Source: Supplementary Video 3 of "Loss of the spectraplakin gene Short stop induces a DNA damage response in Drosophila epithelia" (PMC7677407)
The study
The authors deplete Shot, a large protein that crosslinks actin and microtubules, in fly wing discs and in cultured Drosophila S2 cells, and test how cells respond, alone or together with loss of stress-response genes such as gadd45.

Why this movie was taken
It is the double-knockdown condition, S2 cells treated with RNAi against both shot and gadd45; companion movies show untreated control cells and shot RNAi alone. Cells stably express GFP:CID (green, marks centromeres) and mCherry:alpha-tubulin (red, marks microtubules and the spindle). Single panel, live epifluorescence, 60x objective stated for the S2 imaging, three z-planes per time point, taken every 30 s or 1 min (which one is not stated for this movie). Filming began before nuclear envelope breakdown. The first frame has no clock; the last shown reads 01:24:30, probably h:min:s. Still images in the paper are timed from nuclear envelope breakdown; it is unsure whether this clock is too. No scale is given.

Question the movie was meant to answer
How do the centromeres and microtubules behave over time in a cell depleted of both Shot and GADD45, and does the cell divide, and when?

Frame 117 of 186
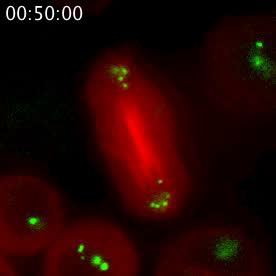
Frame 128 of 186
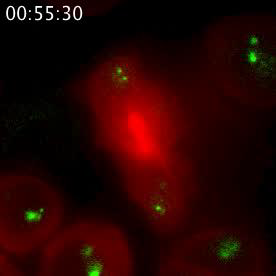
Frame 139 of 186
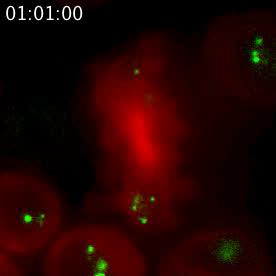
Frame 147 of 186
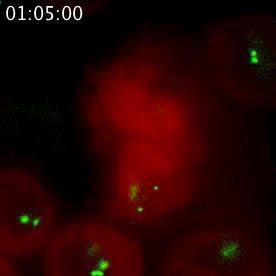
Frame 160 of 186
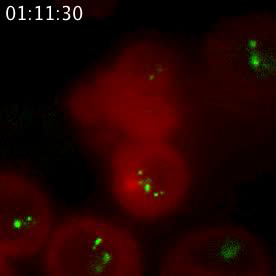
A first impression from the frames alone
Central spindle is dismantled before the waist forms, and the cell still cleaves. The midzone bundle compacts by frame 117 and is thick at frames 122-139. It is mostly gone by frames 143-147, while the equator is still broad. The boundary and waist appear only afterwards (frames 147-160), and no narrowed midbody is seen. In Drosophila cells the central spindle and the contractile ring normally depend on each other, and ingression squeezes the bundle into a midbody. Here the two look uncoupled. Late cleavage might run on cortical cues or on daughters pulling apart, and missing Shot actin-microtubule links could contribute. Focus loss could hide a thin remnant.

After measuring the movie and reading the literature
Spindle bundle fades before waist, also in control
In the one filmed fly cell lacking Shot and GADD45, the microtubule bundle between the separating daughters fades before a clear waist is seen, but the one untreated cell that could be scored does the same and later shows a thin bridge, so nothing here shows that the knockdown uncoupled cleavage from the spindle.

After its chromosomes part, an animal cell gathers leftover spindle microtubules into a midzone bundle, which the furrow normally squeezes into a midbody. The first reader saw this bundle vanish in a cell depleted of Shot and GADD45 before a waist formed, and suggested that spindle and furrow had come uncoupled.

What is missing comes first. There is no membrane or myosin marker, no z-stack, no gadd45-alone movie, and the shot-alone cell stays in metaphase in every frame sampled. Cause is therefore untested, and each condition offers one scorable cell.

The fading is real. Anaphase begins at about frame 94. A bright bundle persists through frame 136, then loses most of its contrast between 140 and 146 while the outline stays broad. Neighbours show no lasting focus change and summed tubulin is steady. Software blur as wide as 16 pixels leaves twice the observed contrast, so defocus alone is a poor explanation.

The order of bundle loss and partition is not settled. A dark seam across the equator is clear only from frame 145, when little bundle signal is left, which favours the reader. But a 10% seam planted in earlier frames was largely hidden by the bundle, so the partition could have begun sooner. The missing midbody carries little weight: the upper daughter flickers out of focus and compression blocks cover the contact zone.

The untreated movie argues against a knockdown effect. One neighbour there divides fully. Its anaphase starts at about frame 32, its bundle is half lost by frame 53, and its neck comes at frames 62-71 at four of five thresholds. At the fifth it comes at 54, just one frame after bundle loss. It later shows a thin tubulin bridge, so a vanished bundle need not mean a lost connection. This cell is dim and blurred, and the control result is one of one.

The best reading is late telophase seen through blur, in a cell that blebs and cleaves slowly. Against it, published fly cells compact the central spindle as the furrow ingresses. The tempo differs, with bundle loss at about 24 against 10.5 min, but one cell each and the authors' own caution about phototoxicity leave that unassigned.

The paper reports time to anaphase and chromosome errors only; Figs 6 and 7 and the supplement do not show this event. Blebbing with slow furrowing and a properly formed central spindle is reported after Syndapin overexpression. The uncoupling claim is not supported.

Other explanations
1. True early dismantling of the central spindle with cleavage by cortical cues, caused by Shot loss (about 7%). For: fast loss with no global focus step; software blur does not reproduce it fully; the seam is first detected only when the ridge is 24-27. Against: same order in 1 of 1 scorable untreated cell; a shallow earlier seam would be masked; no single-knockdown division to compare.
2. True early loss in this cell from light damage or poor health rather than Shot (about 13%). For: strong blebbing, slow telophase; the authors cite significant photobleaching and potential phototoxicity in long runs. Against: nothing here tests it.
3. Mainly focus or tilt, with the bundle intact elsewhere (about 10%). For: upper centromeres flicker out of focus from 145; the control bridge reappears. Against: neighbours show no lasting focus change, summed tubulin is steady, and blur up to sigma 16 px leaves twice the observed ridge.

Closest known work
Nearest: PMC3758542 (opened, passages). In cultured Drosophila D.Mel-2 cells control furrows start within 4 min and are maximally ingressed within 10 min of anaphase; Syndapin overexpression gives ballooning, general blebbing and slowed furrowing with a properly formed central spindle. Same: blebbing, slow furrowing, central spindle formed. Differs: other perturbation; bundle loss relative to the waist is not its subject. Left as new: only the order of bundle loss and visible waist, which the untreated cell shares.
PMC1894651 (opened, passages): in S2 cells Pav::GFP compacts as the furrow ingresses; after feo RNAi furrowing is unaffected and the midzone is less compacted after full ingression. Differs: disorganisation follows ingression.
PMC5177604 (not opened; search abstract only): membrane ECT2, not midzone ECT2, is essential for cytokinesis.
PMC8870657, PMC3325936 (not opened; search abstracts only): background.
Searches 21 and 32 returned no paper on Shot or MACF1 and central-spindle lifetime.

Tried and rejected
Stage focus jump or bleaching as the whole cause and simple blur: do not account for the loss. Repeated frames, saturation: none relevant. Using the seam to prove that partition precedes bundle loss: rejected, since the seam is only clear from 145; using it to prove the reverse: rejected, since a planted 10% seam is masked. My first draft dated the seam to 144-145 and called the order settled; this is withdrawn. Thresholded area: merges with neighbours at 141-150. Normalised width: finds the control neck but misses the main cell's visible waist. High-pass peak search: locked onto other bright structures after frame 144. Video 1 main cell: ends before bundle loss. Video 2: stays in metaphase in the 32 views sampled.

